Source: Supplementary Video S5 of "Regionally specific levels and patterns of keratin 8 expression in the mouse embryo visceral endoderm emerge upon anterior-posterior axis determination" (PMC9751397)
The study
The authors use a knock-in reporter mouse to record where keratin 8, an intermediate filament protein, is found in the epithelia of the mouse embryo from the late blastocyst to gastrulation, in fixed and live embryos.

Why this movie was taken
It is the live-imaging part of the description at embryonic day 6.5. A whole K8-eYFP embryo (CD1 background), dissected out and kept in culture at 37°C, is filmed with no drug treatment described. The only colour, yellow, is keratin 8 fused to eYFP and expressed from the native Krt8 regulatory sequences. Each frame is a 3D reconstruction of a stack; the caption says confocal, the main text says two-photon. One panel, one frame every 60 min, clock from 0 to 360 min, scale bar 50 µm. Embryonic and extra-embryonic regions, and anterior and posterior sides, are not labelled in the frames.

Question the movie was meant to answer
How is keratin 8 distributed across the embryo at this stage, and does its level or pattern change over time?

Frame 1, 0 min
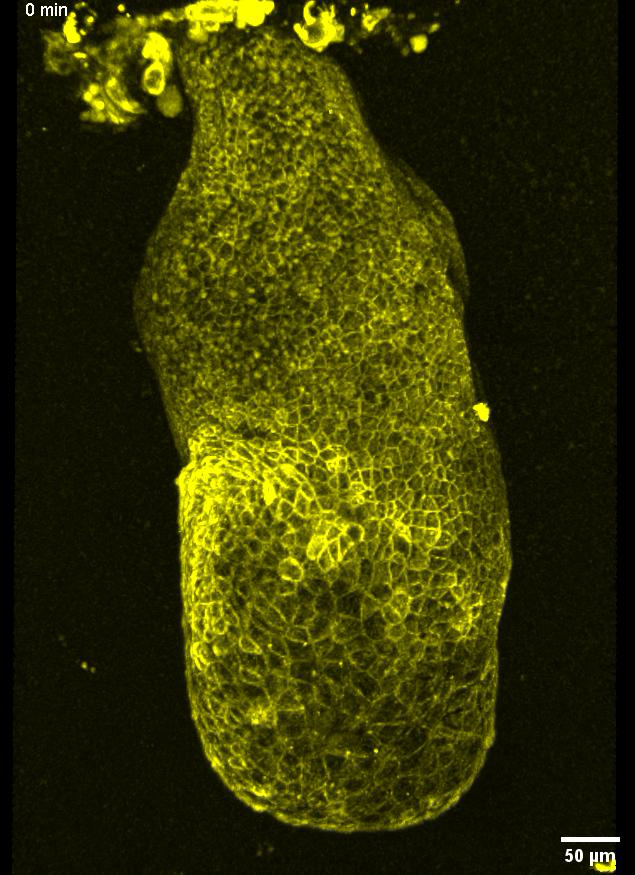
This is an embryonic day 6.5 mouse embryo, a cup-shaped epiblast capped by extra-embryonic ectoderm and ectoplacental cone, with visceral endoderm, a nutrient-absorbing and patterning epithelium, wrapped around the outside. Keratin 8 pairs with type I keratins such as keratin 18 or 19 to build filaments that anchor at desmosomes and help epithelia bear strain. The eYFP fusion reports the protein itself, so the six-hour film asks where it accumulates and whether that changes around the onset of gastrulation.

At the start, keratin 8 is already present across the whole visible surface, probably mostly in visceral endoderm, and outlines cells, as expected for a network concentrated near the cortex and junctions. Over the tapered, presumably extra-embryonic half, cells are small and closely packed; toward the rounded distal tip they are broader, fitting the columnar-to-squamous difference known in this layer.

The level is uneven. Cells along one flank of the embryonic half, up to its border with the extra-embryonic part, carry the most keratin 8, and at that border they look elongated and crowded. This could be anterior visceral endoderm, which other work shows migrates to this boundary, but without an axis marker that is a guess, and edge-on cells overlapping in the projection add some brightness. Scattered single cells and a small cluster are also strongly enriched.

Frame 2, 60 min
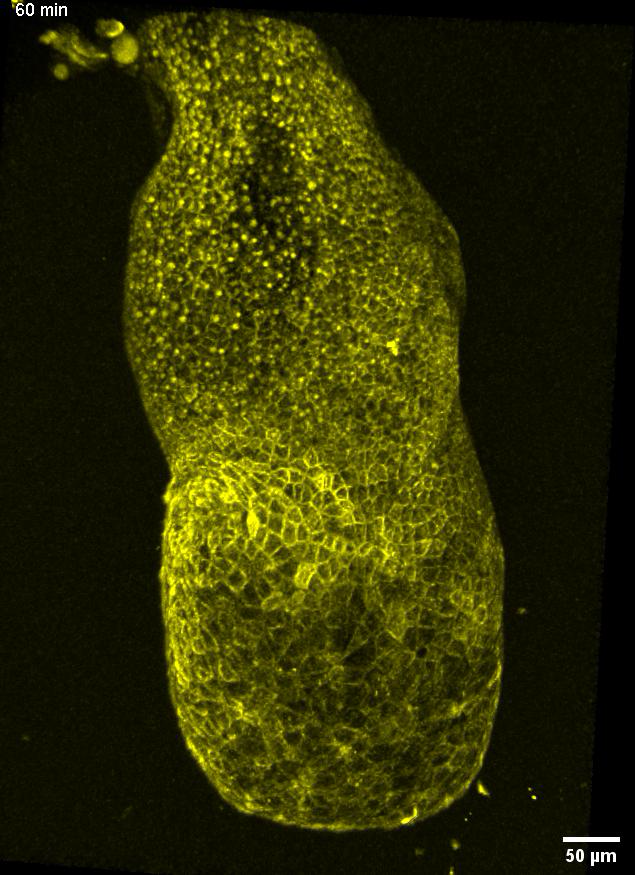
The embryonic half keeps its keratin 8 pattern over this hour: cells along the same flank and at the embryonic/extra-embryonic border remain the richest. Two strongly enriched cells near that border can be recognised again at about the same spacing, 65 µm, so this patch has moved with the embryo with little rearrangement between them, and high keratin 8 lasts at least an hour in a given cell.

Farther distally, the broad cells lose their crisp outlines. The network there looks finer, with strands converging on a few points, and the ring-like cell and small cluster are much less distinct. These cells may be flattening or redistributing filaments, but the stack may also have clipped the nearest surface.

In the extra-embryonic half, round spots a few micrometres across, which were faint an hour ago, now stand out in many cells; distinct ones are roughly two and a half times as dense. Visceral endoderm there is known for large apical vacuoles that act as lysosomes (PMC6629654), so the spots may be vacuole contents, possibly autofluorescent, or keratin gathered apically; this is not clear evidence of increased keratin 8. A small dark patch, with spots but few cell outlines, opens within this half, probably where the stack has cut off the nearest surface.

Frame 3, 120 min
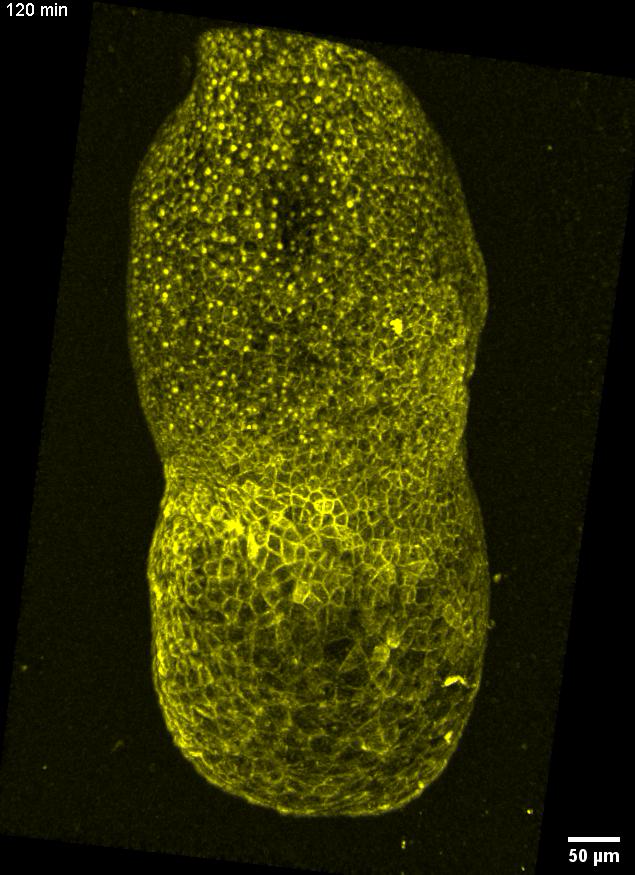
The embryo keeps its keratin 8 pattern for a second hour. The border band remains the richest, and the same two enriched cells there are still about 65 µm apart, so this patch shows no sign of net migration or intercalation between them. Sustained high keratin 8 fits a cell-specific difference in expression or filament stability, not a brief pulse.

In the part of the embryonic half nearest the border, the cells again show complete polygonal outlines, and a few strongly enriched cells are visible; closer to the tip the network still looks like fine strands. Where the outlines have returned, clipping of the near surface is the likelier reason they were lost. Toward the tip, flattened cells or redistributed filaments remain possible.

Both halves look roughly 10–15% wider against the scale bar and the extra-embryonic half also longer, while the embryonic half nearly keeps its length. Growth or cavity expansion could contribute, but so could a tilt of the embryo, and the change rests mostly on a shorter scale bar. The extra-embryonic spots persist, often about one per cell, which favours a stable compartment such as the apical vacuole over transient keratin aggregates.

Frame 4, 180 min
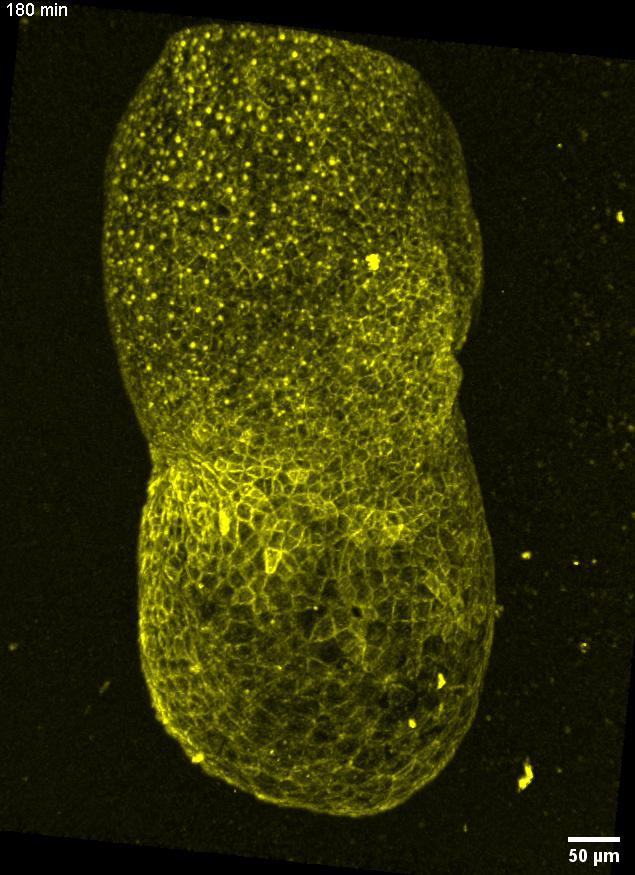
The visceral endoderm holds its keratin 8 pattern and cell arrangement for a third hour, as expected for an epithelium kept coherent by junctions. The two enriched border cells remain about 60 µm apart, a third cell beside them keeps its relative position, and so does a triangular cell farther distally. The sheet is therefore shifting mostly as a unit, without obvious cell mixing.

Levels within individual cells are less constant. One of the border pair changes from diffusely filled to sharply outlined, perhaps because filaments concentrate at the cortex, while the third cell and two filled distal cells fade. A different focal depth could also do this, so my suggestion of sustained enrichment holds only for some cells.

Both halves are about 5% wider, consistent with growth or swelling. The indentation on the flank opposite the keratin-rich one is sharper, probably from bending or tilt. Extra-embryonic spots persist, with no sign of a tissue-wide rise in keratin 8.

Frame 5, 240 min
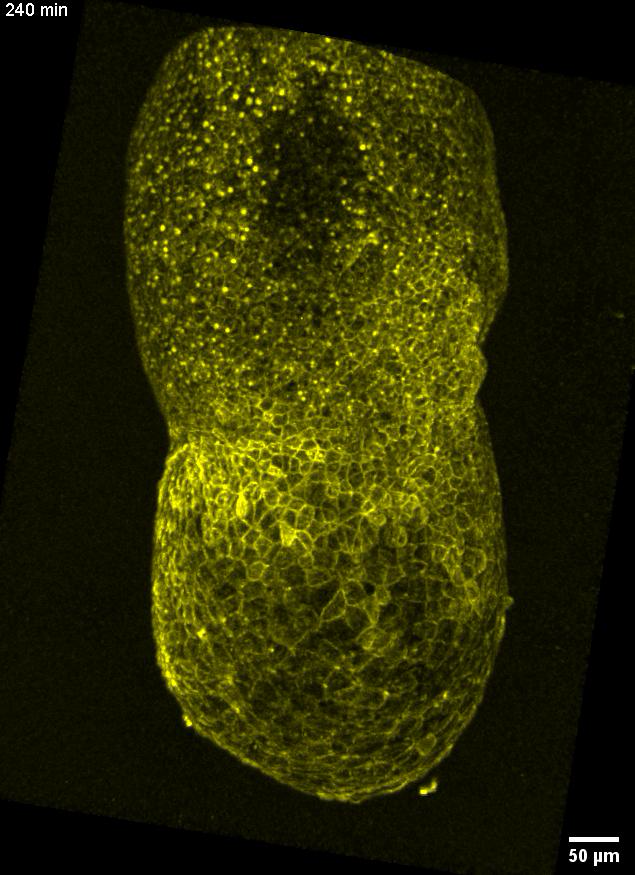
The visceral endoderm stays a coherent sheet for a fourth hour. Around the triangular distal cell, neighbours and a small dark gap keep their places, and the third border cell holds its offset from the more distal of the enriched pair. That pair is now about 55 µm apart, after 65 and 60 µm. The change is not a simple convergence: the spacing around the embryo's circumference stays near 47 µm, while the more proximal cell has come nearer along the long axis and farther from the third cell. A local shear of the sheet could do this, as could the curved flank turning slightly.

The distal cell of the pair, outlined at 180 min, is filled again, so I should withdraw the suggestion that its filaments had settled at the cortex; network fluctuation or focal depth fits better.

At the embryonic/extra-embryonic border, many cells are less drawn out than at the start, and they meet the extra-embryonic layer along a sharper line. Their elongation has been easing for several hours, so tension there may have relaxed, though tilt could do the same.

Keratin 8 remains richest at this border and flank, with no general rise. The dark extra-embryonic area, present at 60 and 120 min and almost closed at 180 min, has returned several times larger. Its coming and going fits bulging tissue clipped by the stack, not progressive keratin loss.

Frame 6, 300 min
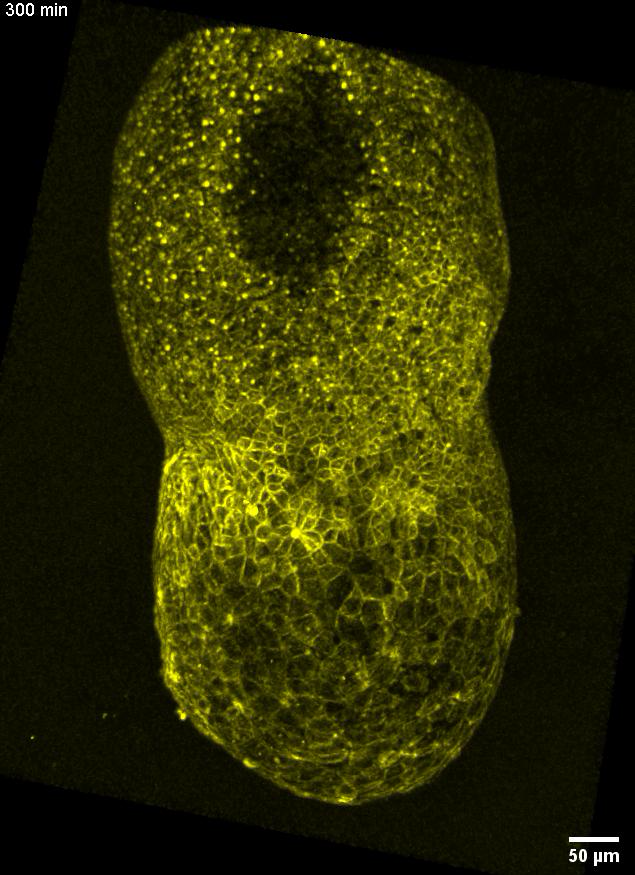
The two enriched border cells appear to be leaving the visceral endoderm surface, or constricting sharply within it. At 240 min the proximal one was a filled, elongated cell about 30 µm long and the distal one a filled triangle; each is now a dense, round body about 10 µm across, and the proximal body has a small bright fragment beside it. Around the more distal one, neighbours have lengthened and point inward as a rosette, as epithelial cells do when they close over a shrinking cell. Apoptotic extrusion or delamination is likely, with keratin 8 concentrating as the cell shrinks. Mitotic rounding is possible, but would not readily explain such a small body and the converging neighbours. The direction of any exit cannot be seen. The pair stays little more than 50 µm apart.

The triangular distal cell persists, so the sheet is not generally disrupted. Compact keratin-bright foci are nevertheless becoming more numerous over the embryonic half. One, about 110 µm distal to the rosette on the rich flank's side, has grown from a faint point to a body about 7 µm across. It could be another constricting cell, a knot of bundled filaments or adhering debris.

Away from the flank, border cells stay polygonal; a few beside it look slightly more drawn out, too small a change to argue for or against eased tension.

Keratin 8 stays richest along this flank and border. The extra-embryonic half is slightly wider and its dark area larger, consistent with clipped, bulging tissue.

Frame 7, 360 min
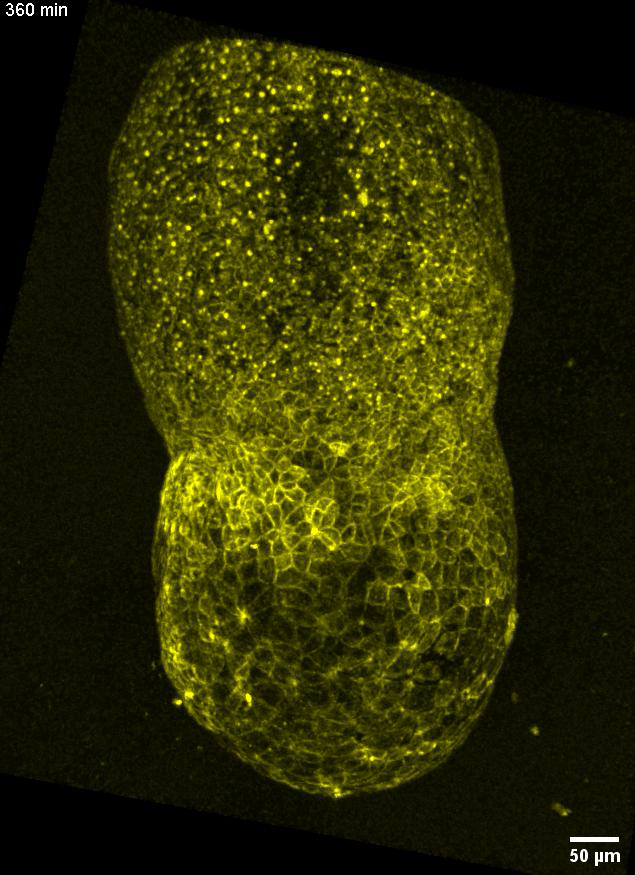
The visceral endoderm keeps closing over the two compacted cells, which are at different stages. At the distal one, neighbours with strong keratin 8 outlines still meet like petals of a rosette, and the dense body persists at their centre but has shrunk from about 10 to 7–8 µm across. At the place expected for the proximal one, judged from its offset to the rosette, ordinary outlined cells now lie and the body is gone; a small bright fragment some 40 µm away could be its remnant or debris. With no clear daughter pair at either place, cell loss or deep constriction fits better than mitosis, although one frame per hour could miss a division. Keratin 8 filaments linked through desmosomes probably help the neighbours stay joined as they close ranks.

Compact bright foci continue to increase over the distal embryonic half. The one distal to the rosette is now star-shaped, about 10 µm across, with strands running outward. In cultured epithelia, sustained stretch slowly gathers keratin into star-shaped bundles (PMC13558057), so this may be a stretched cell rather than a dying one.

The extra-embryonic dark area has halved, and spotted tissue reappears within it, supporting clipping of the stack rather than keratin loss.

Over six hours, keratin 8 stays widespread and richest near the embryonic/extra-embryonic border and along the same flank, with no sustained tissue-wide rise; displayed signal drifts lower, which cannot be separated from bleaching, depth or display scaling. Individual cells change within this stable regional pattern.

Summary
Visceral endoderm encloses the embryo as a single epithelial sheet. Keratin 8 filaments, known to anchor at desmosomes, probably help it bear strain as the tissue inside grows. At 0 min keratin 8 outlines small, packed cells over the extra-embryonic half and broader cells distally, and is richest along one flank and near the embryonic/extra-embryonic border. This pattern lasts to 360 min. Recognisable cells keep roughly their neighbourhood between 60 and 240 min, so the sheet shifts largely as a unit. Two keratin-rich border cells go from about 65 to little more than 50 µm apart; the gap narrows only along the embryo's long axis, so local shear or a turning surface explains it better than convergence. By 300 min both are small, dense bodies, one at the centre of a rosette. By 360 min the rosette's body is smaller and the other is gone; extrusion or deep constriction is likely but not proven. Compact bright foci also increase over the embryonic half from 300 min. Extra-embryonic spots, faint at 0 min, are prominent from 60 min. The dark extra-embryonic area comes and goes: small at 60 and 120 min, almost closed at 180, largest at 300 and half that size at 360 min. It is probably clipped tissue rather than keratin loss.

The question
Keratin 8 is present throughout the visible outer epithelium, unevenly: the border zone and one embryonic flank are richest, and scattered cells stand out. All seven frames show this, without a tissue-wide rise. Displayed signal instead drifts down, by about a fifth in the border zone and extra-embryonic half and about a third distally, mostly by 240 min. Bleaching, depth or display scaling could cause that, so it is not evidence of keratin loss. Individual cells do change: some fade by 180 min, and two compact by 300 min.

The movie answers the question partly. The surface distribution and its six-hour persistence are clear. Levels are less certain, because depth, tilt, clipping and possibly display scaling vary and there is no intensity reference. The projection does not resolve epiblast or mesoderm, and without an axis marker I cannot say whether the rich flank is anterior.

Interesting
1. Two keratin-rich cells compact at 300 min, one inside a rosette that persists at 360 min. They may be dying or leaving the sheet. At AVE migration stages, rosettes in visceral endoderm were seen to form by neighbour rearrangement, not by cell death or division (PMC3274502), but here a tracked cell shrinks at the centre. Other bright foci, one of them star-shaped, may be similar cells or bundled keratin. Confidence in the rosette is high, in cell exit moderate. Test: image every 5 min with membrane and nuclear markers and a caspase reporter, viewing optical sections.

2. Spots, often one per cell, become prominent in extra-embryonic endoderm by 60 min and persist. Clipping alone does not explain them, because they stay when the dark area nearly closes at 180 min. They could be apical vacuole contents, autofluorescence or gathered keratin, perhaps influenced by culture. Confidence is high that they persist, low on identity. Test: image unlabelled littermates, LysoTracker or dextran uptake, and keratin 8 antibody staining.

3. Against each frame's scale bar, the embryonic half widens by nearly a third between 0 and 360 min and lengthens by about a sixth. The waist narrows relative to the embryonic half until 120 min, then widens with it. Growth or cavity expansion could explain this, as could rotation or flattening, but most of the widening comes from the shrinking scale bar; in the image itself it is under 10%. Confidence is low. Test: measure 3D volumes from calibrated stacks, then tension by laser ablation at the border with and without keratin 8.

